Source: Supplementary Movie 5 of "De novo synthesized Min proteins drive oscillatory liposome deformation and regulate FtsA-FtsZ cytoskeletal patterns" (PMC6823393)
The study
The authors make the E. coli proteins MinD and MinE from their genes with the PURE cell-free expression system, on supported lipid bilayers and inside liposomes, and examine how the proteins behave. No living cells are filmed.

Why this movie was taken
It gives close-up views of single liposomes (DOPC/DOPG membrane, called PC/PG) that enclose the PURE system, the minD and minE genes, DnaK chaperones, extra ATP and 1 µM purified eGFP-MinC. MinC binds MinD, so the eGFP-MinC signal (greyscale, bright = more protein) is used to report where the Min proteins are, at the membrane or in the lumen. Three clips are played one after the other. Confocal time-lapse at 37 °C, at or close to the liposome's equatorial plane, during expression (1.5–6 h imaging period). Frame interval not stated and no clock seen in the supplied frames. Scale bar 10 µm.

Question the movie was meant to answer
Where is eGFP-MinC in each liposome, does its distribution change with time, and does it behave the same way in the three clips?

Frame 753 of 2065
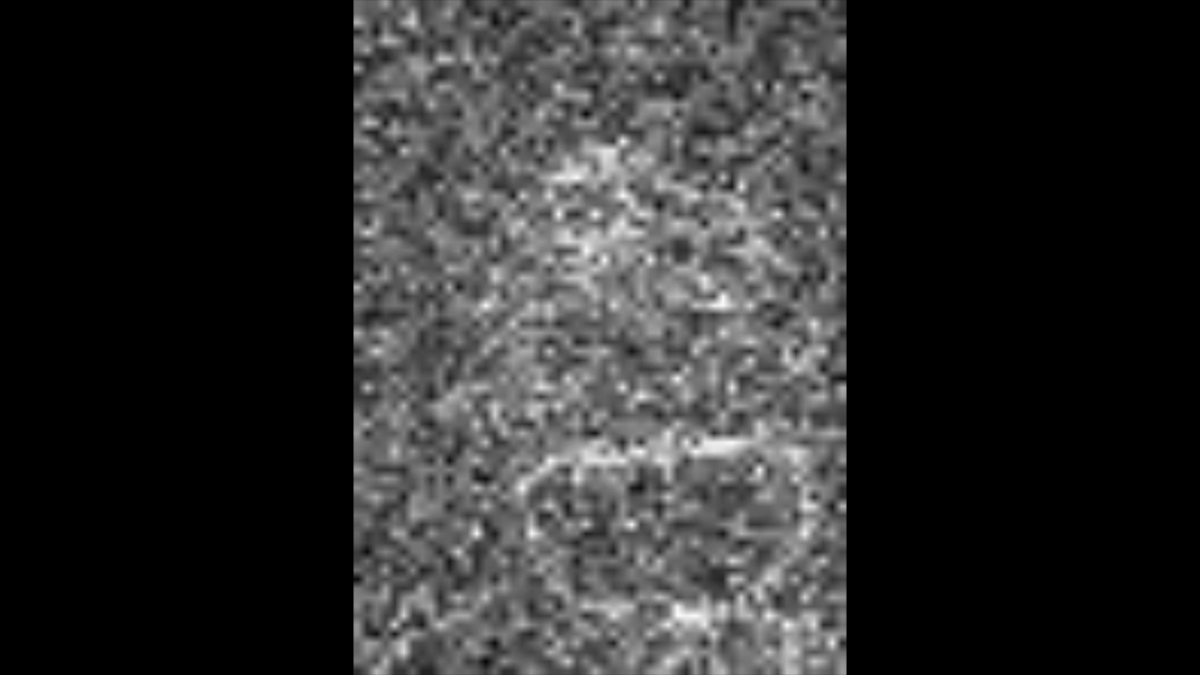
Each liposome here is a cell-sized compartment in which ribosomes and the other purified PURE components make MinD and MinE from their genes. From other work, MinD dimerises when it binds ATP and inserts its amphipathic helix into anionic membrane such as PC/PG. MinE is recruited by MinD and triggers ATP hydrolysis, which releases MinD until it exchanges ADP for ATP and can rebind (PMC7986748). MinC rides on membrane-bound MinD, so eGFP-MinC at the rim reports assembled MinD, and eGFP-MinC in the lumen reports protein that is off the membrane. The clips test whether this cycle, run by proteins made inside the vesicle, moves MinC between lumen and membrane over time.

At this moment two neighbouring compartments appear to be in different states. The lower one carries eGFP-MinC on its membrane, so enough MinD has probably been made to recruit it, but its interior is no darker than the outside solution. It may therefore be a separate liposome, or membrane coated from the upper vesicle's pool. The rim is strongest along the side facing the upper vesicle and in a patch opposite. The upper vesicle has a faint, diffuse signal and no clear continuous rim, suggesting mostly lumenal MinC. One frame cannot tell a stable difference from two phases of one cycle.

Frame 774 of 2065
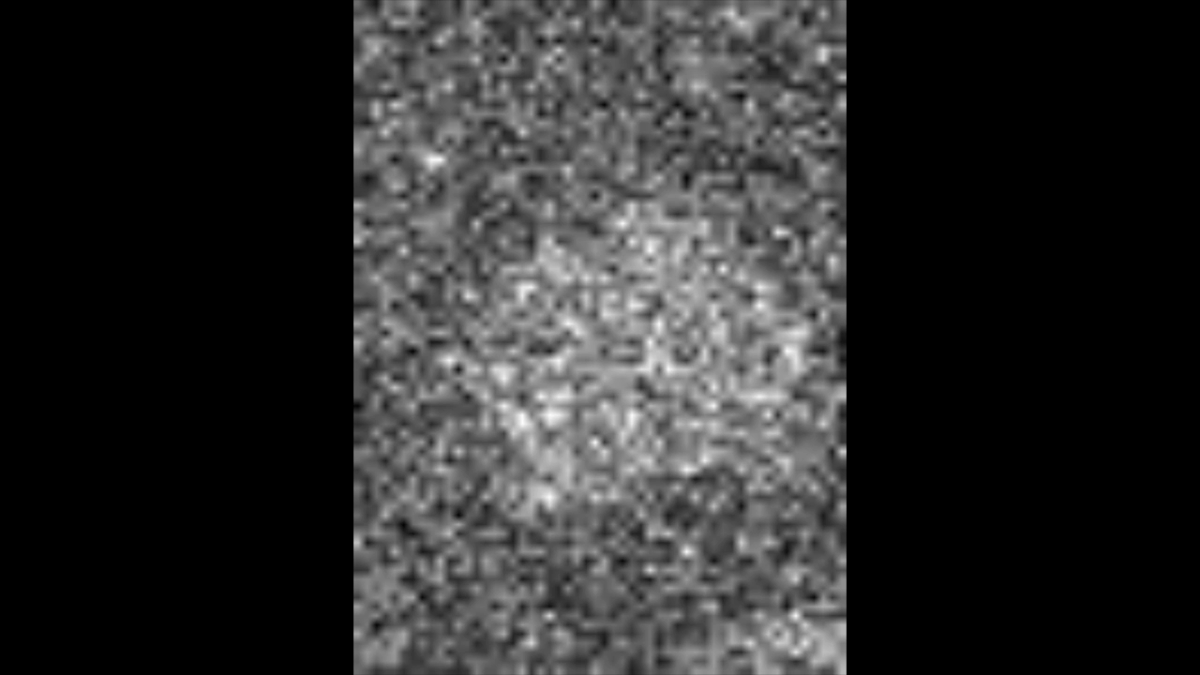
The upper liposome now holds eGFP-MinC mainly off its membrane. Its lumen becomes clearly brighter than its surroundings early in the interval and stays so, without a continuous rim. Over the same early period, the bright line at the contact with the lower compartment disappears. This pairing fits release: MinE-stimulated hydrolysis would detach MinD, leaving MinC to spread through the lumen. MinE itself is not seen.

The lower compartment loses its outline too, keeping only a patch on its far side for a while, yet its interior stays level with the outside solution. MinC released inside it should have brightened it. The simpler reading is that the coat faced the upper lumen and was released there, which would make the lower compartment a vesicle or fold wrapped by the upper liposome. Because the vesicles also shift between frames, movement through the focal plane remains possible. One transition does not establish oscillation; return of the rim would.

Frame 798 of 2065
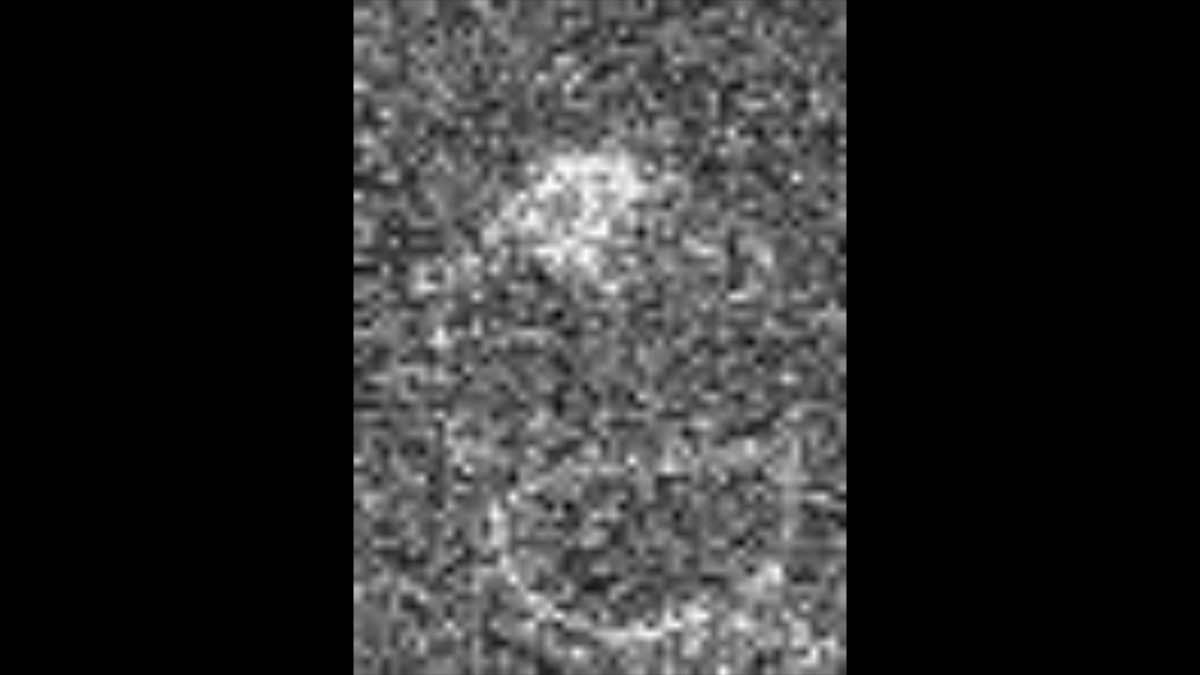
The Min cycle in the upper vesicle now appears to run through a full turn. eGFP-MinC goes from lumen to membrane within one sampled step, giving a strong rim and a lumen about half as bright as its surroundings. That fits MinD-ATP rebinding, probably cooperatively, and carrying MinC with it. The reciprocal change argues for real redistribution rather than drift in focus. Detachment is slower: the rim thins and breaks up as the lumen regains signal, until no clear outline remains. MinE-stimulated hydrolysis would explain this.

The lower compartment follows closely. The rim closes around it one sampled step after the upper flanks are coated, so one smooth oval encloses both, and a weakened outline outlasts the upper one. Its interior neither darkens when its membrane is coated nor brightens as the coat thins. The two therefore probably share one coat-forming pool, held in the upper lumen.

At the far end of the upper vesicle, a small pocket becomes outlined, then diffusely bright. It may be a separate compartment with its own phase, or folded membrane.

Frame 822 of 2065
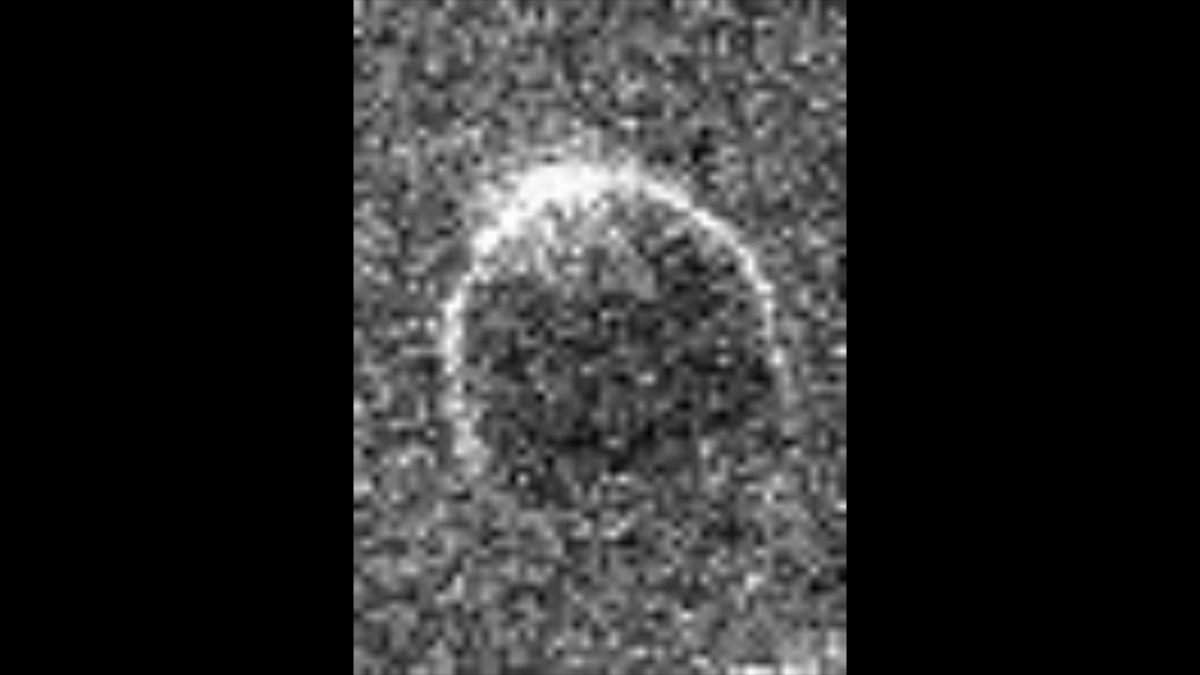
The upper vesicle now gathers its Min proteins at one end before they coat most of its membrane. The small far-end pocket fills with eGFP-MinC and becomes a compact, saturated disc, while the main lumen darkens below its surroundings. That fits depletion of the lumen as MinD-ATP binds membrane, carrying MinC with it. Faint rims then appear on both flanks. Finally the disc gives way quickly to a smooth rim, thickest where the pocket was, with some haze beneath it, while the lumen stays dark. The contact with the lower compartment has no clear rim.

The pocket shares its coat with the rim, so it is more likely a bud or fold of the same vesicle than a compartment with its own phase. In other work, encapsulated MinD and MinE deform osmotically deflated vesicles reversibly (PMC7986748); here a membrane cap tilting through the focal plane could look similar.

The lower end is bare while the far end is coated. The whole-membrane coat has thus given way to a polar one, although focal drift remains possible.

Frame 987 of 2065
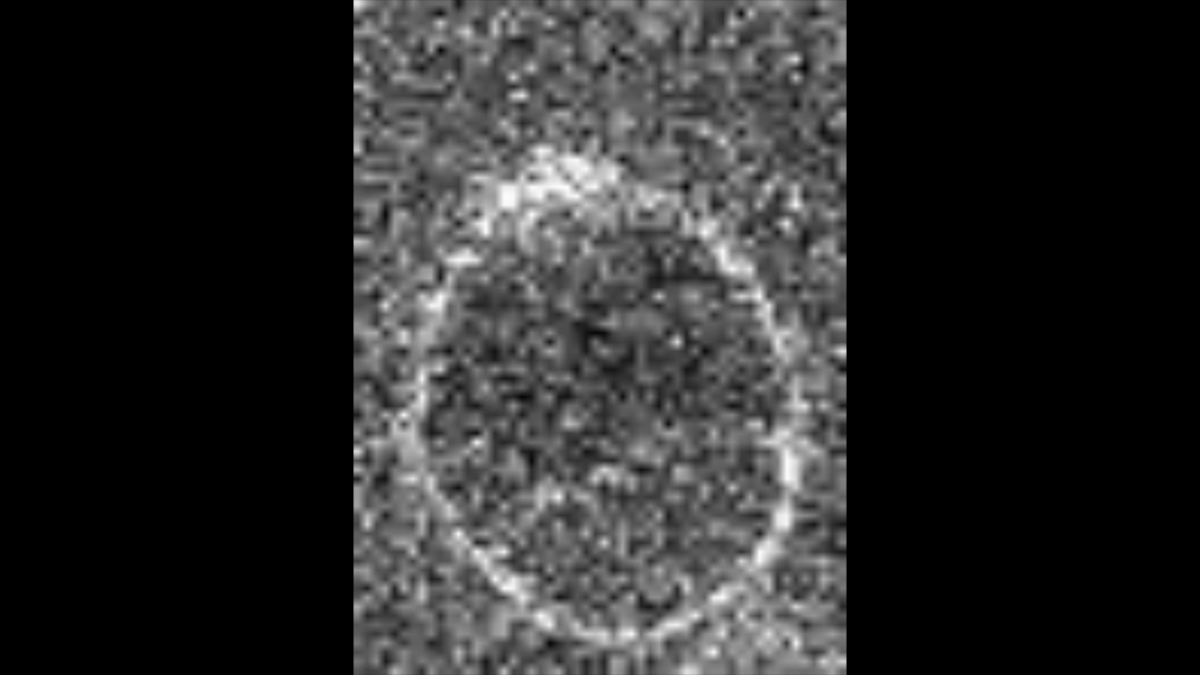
The Min proteins now alternate repeatedly between membrane and lumen, after one passage onto the lower compartment. When the upper rim fades, eGFP-MinC strongly coats the whole lower contour, while the upper lobe has a dark lumen and almost no rim. The missing upper protein suggests that it moved onto the lower membrane. The lower interior stays near the outside level in every phase, whereas the upper lumen swings widely. The lobes therefore probably do not share a lumen: the lower one looks like a vesicle or fold of membrane coated from the upper pool.

The signal then spreads diffusely through the upper lobe, and the proteins pulse: an outline round both lobes, a bright lumen, an outline, a bright lumen, and now a third outline around a darkened upper lumen. The rim returns about 44–48 movie frames apart and each time assembles within one sampled step, then fades more slowly. A faint partition persists, and the compartment beyond it is brighter than the upper lumen.

MinD binding and MinE-stimulated release probably drive the exchange. A brief intense spot inside the joint outline may be a coated bud or tubule.

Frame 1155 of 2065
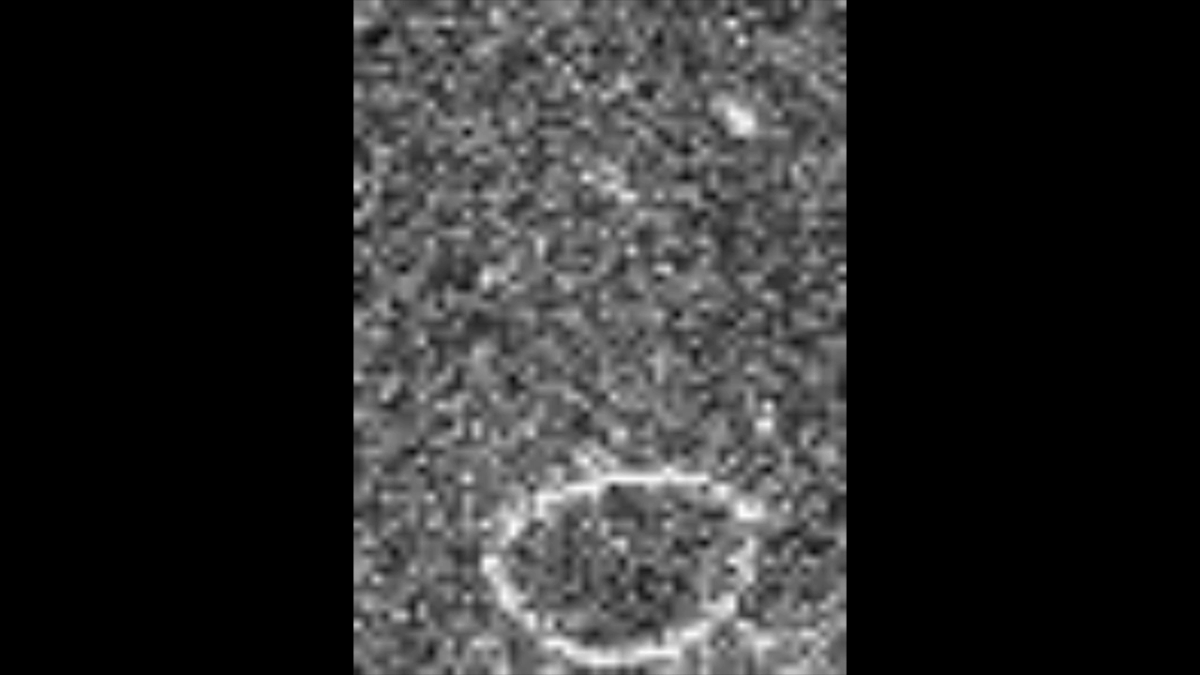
The liposome's Min proteins now shift between opposite ends of the membrane, not just between membrane and lumen. eGFP-MinC leaves the joint outline, passes through a faint diffuse phase and forms a cap on the upper end, with faint flanks and a bare lower end. The rim then spreads over both flanks, and the coat ends up strong around the closed lower lobe while the upper lobe loses its rim, before returning to the upper side and cap. Later a weak arc marks one flank, and the lower lobe is outlined again, about 112 movie frames after its previous outline began.

This resembles the pole-to-pole switching known in E. coli. MinE probably releases MinD where it is dense, and MinD-ATP rebinds where MinE is sparse. When the lower lobe is first coated, the upper lumen is still darker than outside, and the lower interior does not change. That supports one protein pool, lying in the upper lumen and coating the lower membrane from that side. Two adhering vesicles with separate pools would not readily explain it.

Return to the same sites argues against one-way focal drift.

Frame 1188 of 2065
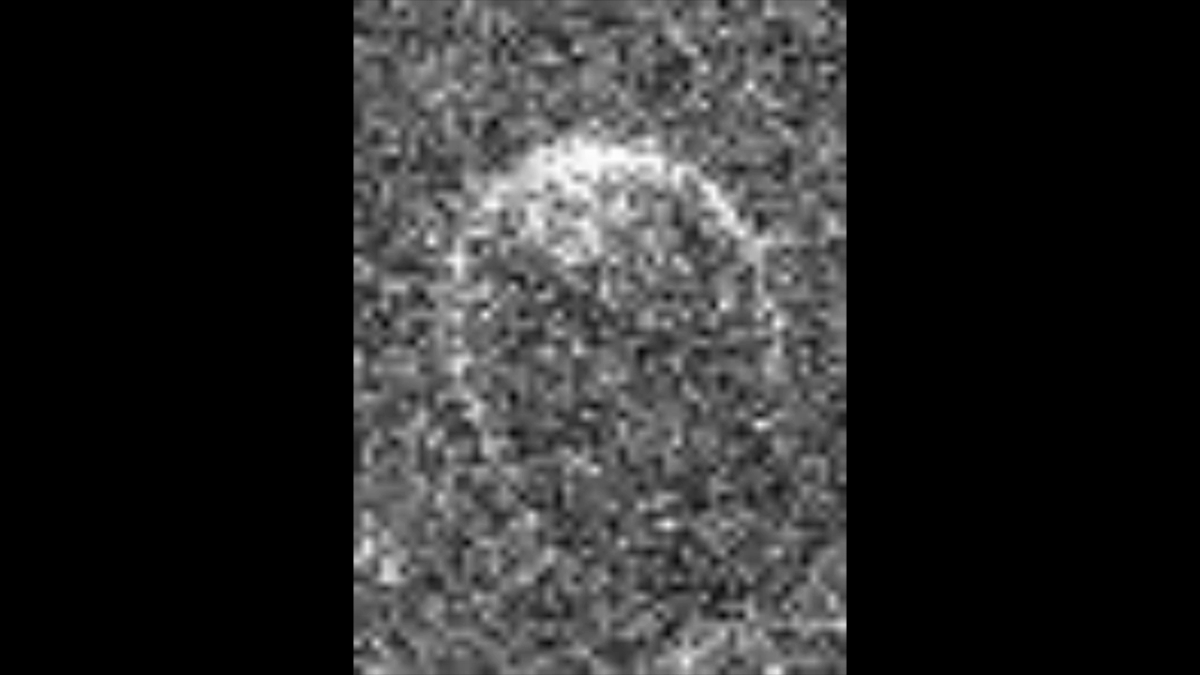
The liposome hands its Min proteins from the lower lobe to the upper membrane through a brief, mostly unbound phase. eGFP-MinC first coats the whole lower lobe, whose outline changes from oval to angular. The coat then thins and breaks, lasting longest along the boundary with the upper lobe, while faint diffuse signal appears above. Almost no rim remains before a strong arc forms over the upper end within one sampled step, leaving the lower end bare.

This order fits MinE-stimulated release, diffusion and fast MinD-ATP rebinding. The haze appears in the upper lumen and not inside the lower lobe, so the lower coat is probably shed into the upper pool.

The upper coat then thins and becomes patchy along the flanks but thickens at the end. In E. coli, the polar MinD zone similarly shrinks toward the pole as MinE works at its edge; that may be happening here. The haze beneath the cap could be released MinC or obliquely sectioned coated membrane.

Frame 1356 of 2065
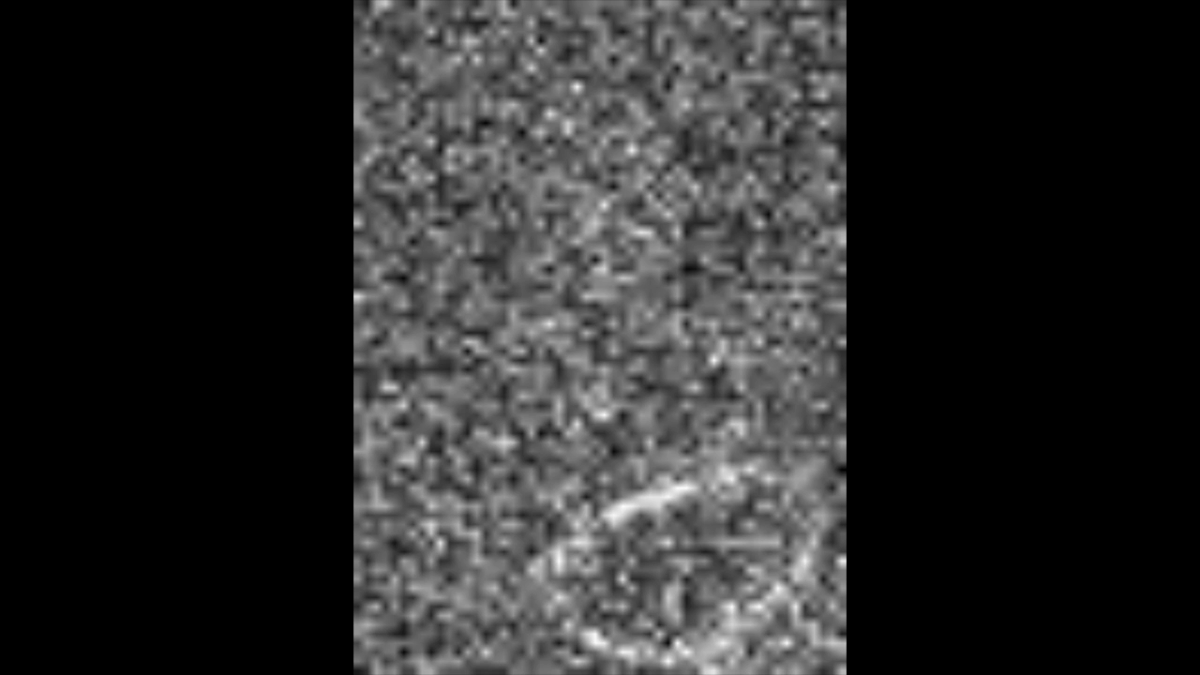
The Min proteins now repeat the same end-to-end sequence twice, which makes sustained oscillation much more likely than drift. Each time, eGFP-MinC occupies an upper cap with one or both flanks, contracts into a compact cap, spreads thinly back along a flank, then outlines the lower lobe and leaves the upper membrane bare. Between turns, the lower coat shrinks to a patch near the boundary while the upper lumen becomes faintly brighter, fitting MinE-stimulated release before MinD rebinds above. The cap takes one flank more strongly in the second turn, so the pattern is not identical.

The lower outline recurs after about 104 movie frames, with no faster cycle in between.

The contracted cap closes around a small, dimmer area both times. The membrane there probably forms a recurring bud or fold, though an obliquely cut cap could look similar. The lower lobe's interior stays level with the outside through both turns, which supports a Min-coated vesicle or fold served by the upper lumen rather than a lobe with its own pool.

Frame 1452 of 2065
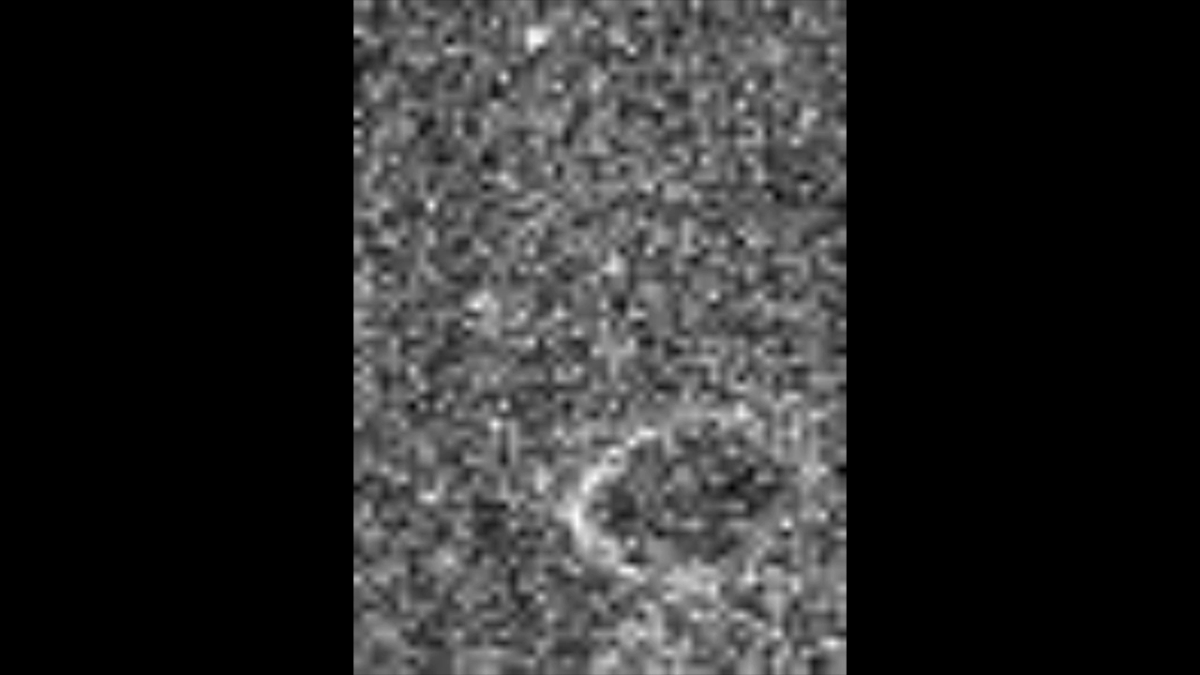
The Min proteins complete another end-to-end turn, and this time they appear to travel along the membrane for part of it. From a fully closed coat on the lower lobe, eGFP-MinC passes through a short diffuse phase in the upper lumen, with a faint arc on one flank, to a broad upper cap with both flanks. The cap retracts to one flank and the end, then condenses into a compact ring toward the other side of the end. The ring gives way to an arc running down the first flank, and the lower lobe is now outlined most strongly on that same side. MinD-ATP probably rebinds ahead of a zone where MinE releases it, making a lateral wave, although diffusion between separate binding sites could give the same order.

The lower outline begins again about 104 movie frames after its previous start, the same interval as the turn before, so the oscillator keeps a steady pace.

A diffuse signal persists beyond the lower lobe even while that lobe is coated, so it probably belongs to another vesicle or an out-of-focus membrane.

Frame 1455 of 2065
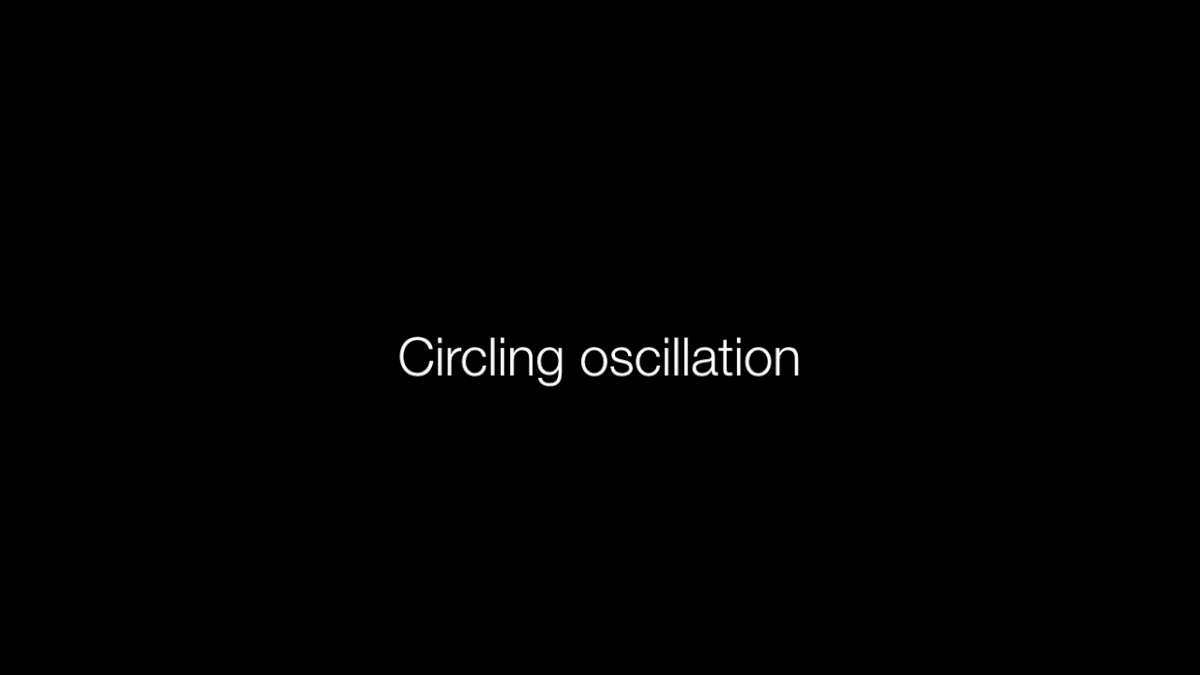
The Min proteins cannot be followed over this interval: the liposome clip ends with eGFP-MinC still coating one side of the lower lobe, and a title card reading "Circling oscillation" replaces it. The label is the authors' classification of the next clip, not evidence yet, and the next liposome's state should not be read as a continuation of this one.

Circling would mean that a MinD-rich arc keeps moving round the membrane in one direction. From other work on Min waves, MinD-ATP binds at the front while MinE accumulates toward the rear and releases it. Part of the rim should then stay coated throughout, with less lumenal brightening than in whole-membrane pulsing. A rounder vesicle, lacking a long axis to fix two poles, could allow this. One equatorial section shows circling only if the wave travels within that plane; a wave crossing it could resemble end-to-end switching.

